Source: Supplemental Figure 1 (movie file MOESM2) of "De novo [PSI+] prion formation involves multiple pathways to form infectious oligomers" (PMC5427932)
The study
The authors overexpress the prion domain of Sup35 fused to GFP in budding yeast (Saccharomyces cerevisiae), which induces the prion [PSI+], and follow the fluorescent protein in living cells by 3D time-lapse imaging. They also study the protein biochemically and by transfection of lysates.

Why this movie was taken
It is one of several example recordings of single cells during induction. The strain is 74-D694 [psi-][PIN+], carrying Sup35PrD-GFP (N-terminal and middle domains) under the copper-inducible CUP1 promoter. Cells were induced for about 18 h with 25 µM CuSO4, then moved to fresh medium on a concanavalin A-coated slide; cells with diffuse fluorescence were chosen for filming. Green is Sup35PrD-GFP. Single panel. About ten z-layers (0.5-1 µm apart) were taken every 30 s or 1 min and deconvolved; the display is probably a maximum projection, but this is not stated for the movie. The exact frame interval and scale are not given; no clock or scale bar is visible in the frames supplied.

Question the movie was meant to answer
Does the distribution of Sup35PrD-GFP in a cell change over time, and if so where, when and into what form?

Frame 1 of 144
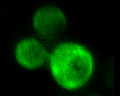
These budding yeast cells carry an excess of Sup35PrD-GFP, the aggregation-prone part of a translation termination factor, and still hold most of it dispersed through the cytoplasm. Full-length Sup35 (eRF3) normally works with Sup45 to release finished proteins from ribosomes. Its N domain, rich in glutamine and asparagine, is largely disordered but can convert into amyloid that templates further Sup35; the charged M domain helps keep it soluble. From other work, overexpression raises the chance of that first conversion, and [PIN+], usually the prion form of Rnq1, probably helps by cross-seeding it. Hsp104 then fragments the amyloid into heritable seeds. The experiment asks when and where the dispersed pool begins to assemble.

The largest cell contains the most reporter, perhaps because copper induction or plasmid copy number differs between cells. Its cytoplasm surrounds a large dim region, most likely the vacuole, which excludes the protein. Broad brighter patches near the periphery lack the sharp edges of a focus or ring, so they may simply be thicker cytoplasm beside the vacuole, although early local enrichment is possible. The two neighbours are dimmer and more uniform. No cell has a distinct aggregate yet, but diffuse fluorescence cannot exclude oligomers too small to resolve.

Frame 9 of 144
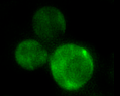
The largest cell is now concentrating Sup35PrD-GFP at one site, in the thin strip of cytoplasm between its vacuole and the cell cortex. A broad patch there persists over successive frames, moves little and tightens into a small, sharp focus. This makes the earlier reading of thicker cytoplasm less likely for this patch. The other two rich areas behave differently: the one facing the neighbouring cell varies, and the one at the opposite end stays diffuse, as cytoplasm filling space around a vacuole would.

Probably a first assembly has formed and is capturing soluble protein by templated growth, though fluorescence alone cannot tell amyloid from a condensate. Other work links early Sup35 foci to the cell periphery, where cortical actin and endocytic proteins such as Sla2 may help gather them, or to a perivacuolar deposit; this narrow strip fits both. The cytoplasm has dimmed, but so have the focus-free neighbours, so bleaching or display scaling may explain that rather than recruitment.

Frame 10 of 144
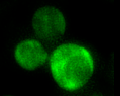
The compact Sup35PrD-GFP focus has not held its form. Within one frame it has become a broader, softer patch in the same strip between vacuole and cortex, trailing along the cell edge and little brighter than the other two cytoplasm-rich areas.

A mature amyloid deposit should not dissolve in about a minute, so this may be a small, labile cluster that loosens and regathers, perhaps a condensate or loosely tethered oligomers. A tiny particle moving or tilting between z-layers, or a change in focus, could look the same and would leave the assembly intact. The site's persistence favours a real local enrichment there.

The cytoplasm has brightened in all three cells, including the two without foci. Bleaching does not reverse, and new synthesis would not act this fast, so the earlier dimming was probably display scaling set by the bright focus. It is therefore not evidence that the soluble pool was being depleted.

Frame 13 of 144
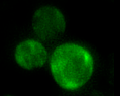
The largest cell has regathered Sup35PrD-GFP at the same site between vacuole and cortex. The soft patch becomes a short bar lying along the cell edge, holds for two frames, then narrows and turns slightly, sitting a little inside the edge. Reappearance in the same place favours one persistent assembly that shifts and reorients within this narrow strip. My earlier suggestion that it loosened within a minute is therefore weaker; it may simply have moved partly out of the imaged layers. A labile condensate that changes shape remains possible.

The slight inward shift suggests that the assembly is not rigidly fixed to the cortex. Loose tethering to cortical actin, or confinement by the vacuole, could explain why it stays nearby, but neither is labelled here. The cytoplasm-rich areas elsewhere in this cell remain diffuse and fade relative to the assembly. The uppermost, focus-free neighbour also dims, so this does not yet show that soluble protein is being drawn in.

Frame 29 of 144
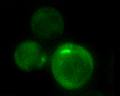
The largest cell now holds its Sup35PrD-GFP in a sharp, straight bar that travels through the cytoplasm. The assembly moves partway around the vacuole, broadening, narrowing and turning on the way, and at times lies across the strip rather than along it. It ends beside the vacuole with cytoplasm between it and the cortex, so my earlier idea of a site held near one point on the cortex no longer fits. In other work, early Sup35 foci likewise move for 20-30 min before settling near the periphery, and do so without actin's help (PMC9321047). Diffusion around the vacuole, or vacuole movement, could carry this one.

A liquid droplet would tend to round up, so the elongated form favours an ordered assembly, probably bundled fibrils. Its varying outline may partly reflect tilt between z-layers.

The adjacent smaller cell also gathers reporter into a focus, sharp at frame 24, at its cortex facing the larger cell. The focus softens into patches that shift along that cortex, then sharpens again, fainter, by frame 29, suggesting a small, mobile assembly. The uppermost cell remains diffuse, so cells at similar induction times differ in when visible assembly begins.

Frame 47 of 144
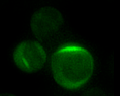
The largest cell is now extending its Sup35PrD-GFP assembly along the boundary between vacuole and cytoplasm. The bar lengthens through broad phases and first sharpens into a line at frame 41, already nearly twice its earlier length; at frame 47 it spans almost half the cell's width. Growth along one axis fits fibrils adding soluble protein at their ends, though shorter bundles could also be joining, or a tilted bar could have turned flat. The closely spaced parallel lines now visible may be separate bundles, or deconvolution artefacts. The vacuole and cortex probably confine and align the lengthening assembly.

The smaller neighbour's focus gives way within a frame to a thin, straight rod inside the side facing the larger cell, seen at frames 30-31 and again at 34. It then passes through diffuse patches to a short bar lower on the cortex, and becomes a thin rod further round the cell. This is probably one small rod that tumbles, looking like a spot when seen end-on, though new assemblies cannot be excluded. Two cells converging on straight forms strengthens the case for ordered bundles.

Substantial diffuse reporter remains in both cells. The uppermost cell, still without an assembly, dims too, so depletion remains unproven.

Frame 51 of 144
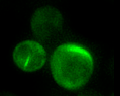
The largest cell's Sup35PrD-GFP assembly now slides around the vacuole and bends to follow the narrowing cytoplasm. The straight line of frame 47 becomes a curved band reaching further along one flank, while its end on the other flank retreats. Its overall span is about the same, so this looks like relocation more than growth. A flexible bundle, or several shorter bundles sliding past one another, could curve this way, with the vacuole and cortex acting as a mould.

The smaller cell's rod behaves more like a stiff rod: it swings to a new angle, blurs away for one frame, then returns straight, sharp and similar in length, with one end still near the cortex. Amyloid would not dissolve and rebuild that fast, so the rod probably tilted or left focus. Its earlier vanishing focus may have the same explanation. A loose cortical attachment could act as the pivot, but this is a guess.

The diffuse signal brightens in all three cells, so it again says nothing about depletion.

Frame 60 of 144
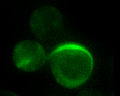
The largest cell is extending its Sup35PrD-GFP assembly into a long arc moulded between vacuole and cortex. Where frame 51 suggested relocation, the band now keeps its hold on the far flank while its other end spreads across the cell toward the smaller neighbour. The gain builds unevenly, with broad phases before the sharp arc appears, so part of it may be focus. Its thick middle and thin tapering ends fit overlapping fibril bundles that lengthen or slide apart. Other work describes peripheral rings and lines during [PSI+] induction (PMC3098188); this could be a partial ring.

The smaller cell's rod swings from steep to shallow, blurring and resharpening on the way. Its outer end shifts along the cortex, which weakens my idea of a fixed pivot, and it briefly looks split into strands, perhaps a loosening bundle.

Reporter again links these two cells where the larger one tapers, as a narrow, faint bridge did intermittently from frame 1 to about frame 28. The bridge carries about three-quarters of the smaller cell's cytoplasmic signal, while the gap between that cell and the uppermost one carries about a quarter. This makes a bud neck between mother and daughter likely, rather than out-of-focus light. The arc is not seen to cross it.

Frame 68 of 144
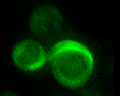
The larger cell's Sup35PrD-GFP assembly now appears to reach into the neck joining it to the smaller cell, and for several frames the two cells' assemblies line up as one continuous strand. The arc's tapering end advances to the neck while the smaller cell's rod shifts toward it. A thin curved line then runs from the smaller cell into the neck, followed by a straighter, fainter one. This makes an open mother-bud neck much more likely than out-of-focus light. The bundle may have threaded through, or two bundles may have met end to end; the frames cannot separate these.

The strand does not stay distinct: the neck is now faint, the smaller cell holds a short, thick band along its cortex beside it, and the larger arc is broad and soft. Such rapid loss probably reflects tilt or focus, though sliding or separation is possible. From other work, daughters usually inherit the prion as small, Hsp104-generated seeds, so a bridging bundle would be an unusual route.

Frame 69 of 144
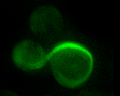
The larger cell's Sup35PrD-GFP bundle again runs into the neck, so the two cells still share cytoplasm there and the bundle was probably intact at frame 68, merely tilted or partly out of focus. Within one frame, the broad band sharpens into an arc around the vacuole, and its tapering end reaches the neck. This is too fast for fibrils to regrow.

The smaller cell's short cortical band softens and fades as the neck fills, leaving a dim trail that curves away from the neck. The bundle could be sliding toward the larger cell, or its far part may have left focus. Some fading is probably display scaling, because the uppermost cell dims too. If this is one strand, it bends in opposite directions on either side of the neck, so it is flexible and follows each cell's outline. Two bundles meeting end to end remain possible.

The arc's thin far end now runs further along the cortex, but one frame cannot show growth.

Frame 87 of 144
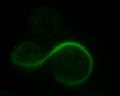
The two joined cells now share what looks like a single Sup35PrD-GFP strand, which runs around most of the larger cell, through the neck and along the smaller cell's cortex. In the larger cell, the end away from the neck lies further along in successive sharp frames, passing down the flank, under the vacuole and onto the next flank, leaving an open ring. That progress fits fibrils adding protein or bundles sliding apart, while each abrupt sharpening is probably focus. The neck connection persists throughout, so the loss I described at frame 68 was not separation, though two bundles overlapping end to end remain possible.

The strand is not firmly held at the cortex in either cell. In the larger one it cuts across the flank as a chord at frames 71-72 and most clearly at 76, with cytoplasm outside it, and is back along the edge one frame later. In the smaller one it lies almost straight across the interior, then bends back along the cortex and begins to curl up the far side. Flexing or rocking of a loose bundle would do this.

The larger cell's broad cytoplasmic crescent gives way to a thin line, as recruitment would predict, but the strand-free uppermost cell dims too, so depletion is still unproven.

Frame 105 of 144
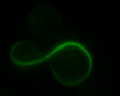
The larger cell has nearly closed its Sup35PrD-GFP strand into a ring around the vacuole. The free end, which stopped partway up the flank beside the neck, climbs steadily as a thin line and reaches the neck about two-thirds of the way through the interval, where it stays. The strand in the smaller cell does not retreat but follows the cortex further around the far side, so the whole strand is not simply sliding into the larger cell. Fibrils are probably adding protein, or bundles are spreading past one another. The new section is faint and thin, as a few fibrils would be, although soluble reporter in a very thin layer of cytoplasm could add to it.

Other work describes such rings during [PSI+] induction; here the vacuole and cortex probably shape one. The first-formed arc broadens and then sharpens without changing course, most likely focus. The paired jagged steps in it look like an imaging artefact, not breaks.

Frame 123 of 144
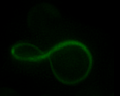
The smaller cell has now carried its Sup35PrD-GFP strand back to the neck, so the two joined cells hold what looks like one figure-of-eight. The closing section is thin and intermittent: hints of it appear in the first frames of this interval, it is a clear line by about frames 115-118, and it blurs and sharpens again up to the current frame. Fibrils are probably extending or bundles sliding along the cortex, with focus deciding which frames show it.

In the larger cell, the thin section beside the neck becomes more continuous and more even with the rest of the ring, as expected if fibrils thicken it. The older arc mainly flickers in brightness and sharpness.

The smaller loop also flattens to a narrow almond, with a bright spot at its outer tip. Nearly all the narrowing comes from its thicker, first-formed side, which moves inward by about a sixth of the cell's diameter and leaves faint diffuse reporter behind it, so this side is not fixed to the cortex. The loop may be tilting, so that the strand at the tip runs through several z-layers and its signal adds up in projection; a tight bend or overlapping ends could look similar. No separate fragments are visible, so any Hsp104 cutting is not resolved here.

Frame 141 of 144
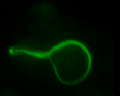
The joined cells are no longer visibly extending their Sup35PrD-GFP strand; the figure-of-eight is changing shape instead. In the smaller cell, the two sides of the loop approach to about half their separation, open again at frames 136-137, then converge until they nearly merge into one line, leaving a short bright bar across the outer tip. This reversible closing favours a loop rocking toward an edge-on view over steady collapse. The tip sits slightly further out when the loop is narrow than when it reopens, as a squeezed loop of fixed length would, so some real flattening is possible, but the shift is very small.

In the larger cell, the thin section beside the neck leaves its rounded course, straightens, then bends slightly inward, while the thick older arc hardly moves. This section is therefore not fixed to the cortex, and my idea of a mould set by vacuole and cortex is weaker here. Tension could straighten it, but the inward bend suggests bending stiffness, pressure from other contents, or tilt.

The strand brightens, but so does the strand-free uppermost cell, so this is not evidence of added protein.

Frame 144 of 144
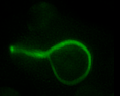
The joined cells end the movie with their Sup35PrD-GFP figure-of-eight still in place and mobile, but not visibly growing. In the smaller cell, the bar at the loop's outer tip shrinks to a round spot as the two sides come together, then becomes a bar again in a slightly different position as the strand broadens. A loop rocking about an edge-on view would do this, because the strand at the tip would run through depth and its signal would add up. The tip's small outward shift lasts until the sides lie closest, at frame 143, and has shrunk again in the last frame, so it is poor evidence for lasting flattening.

In the larger cell, the thin section loses its inward bend and bows gently outward, so it is flexible, and steady tension is unlikely.

Overall, the movie shows diffuse reporter becoming a mobile bar, then a ring spanning two cells, probably of bundled fibrils. Diffuse reporter no longer outlines the smaller cell, as it still does the strand-free uppermost cell. This fits recruitment into the strand, although a change in that cell's shape or tilt could contribute. Whether this assembly yields heritable [PSI+] seeds is not shown.

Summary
Excess Sup35PrD-GFP supplies disordered prion domain that can convert to amyloid and template more; from other work, [PIN+] probably helps by cross-seeding. All three cells begin with diffuse reporter, and a faint bridge already joins the larger and smaller cells, probably mother and daughter. The larger joined cell gathers reporter beside its vacuole by frame 9 and carries a mobile bar by frame 29, which nearly doubles in length by frame 41 and becomes an arc by frame 60. The smaller cell forms its own focus facing the larger cell (frame 24), then a tumbling rod (first seen at 30-31). From about frame 64 the assemblies align through the neck, and by frame 87 look like one strand. The larger cell's ring nearly closes by frame 105 and the smaller cell's loop by about 115-123. Thereafter the figure-of-eight mainly changes shape. The uppermost cell remains diffuse.

Comparing cells within single frames avoids display scaling. Away from the strand, the smaller cell's cytoplasm falls from about 1.6 times the uppermost cell's signal to roughly equal, and the larger cell's interior from 1.6-1.9 to about 1.3 times, although the strand's glare adds to both late values. This supports recruitment better than my earlier notes allowed. At 30 s or 1 min per frame, the movie spans roughly 1.2-2.4 h.

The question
Yes: Sup35PrD-GFP changes from diffuse (frame 1) to a bar (29), an arc (60), a shared strand (87-105) and a nearly closed figure-of-eight (123-144). The movie answers clearly that distribution changes and into what visible form. It answers where only partly: assembly begins in cytoplasm near the larger cell's vacuole and cortex, but neither is labelled, and the bar then moves freely. It answers when only by frame number, because the interval is unknown and invisible oligomers may come earlier. It does not show whether the strand is amyloid (in other work only about 60% of such new rings bind the amyloid dye thioflavin T, PMC4287349), whether growth is by end addition or bundle sliding, or whether heritable [PSI+] follows. The ring is one outcome: in the paper's companion movies, other cells gather reporter into compact dots or short curved rods.

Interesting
1. The strand crosses the neck and persists there to the end. Mother and daughter probably still share cytoplasm, and the bundle might hinder cytokinesis or alter prion inheritance; in other work large aggregates stay in the mother (PMC9321047). I am fairly sure of continuity in projection, unsure whether it is one bundle. Test with septin and membrane markers, bleaching on one side, and longer filming.

2. Both joined cells start visible assemblies of their own while the uppermost cell stays diffuse, and the smaller cell's first focus appears beside the bridge, after the larger cell's. A seed passing through the neck, or dose, could explain this; confidence is low with three cells. Test by measuring reporter level against onset in many cells, and by photoconverting reporter in one joined cell.

3. The strand lifts off the cortex for a frame or two and returns (71-76), and the mature loop bends, closes and reopens, so it is apparently not firmly fixed there. Confinement by vacuole and cortex may shape it more than attachment; confidence is moderate because tilt can mimic bending. Test with vacuole and cortex dyes, latrunculin to remove actin, and faster z-stacks.

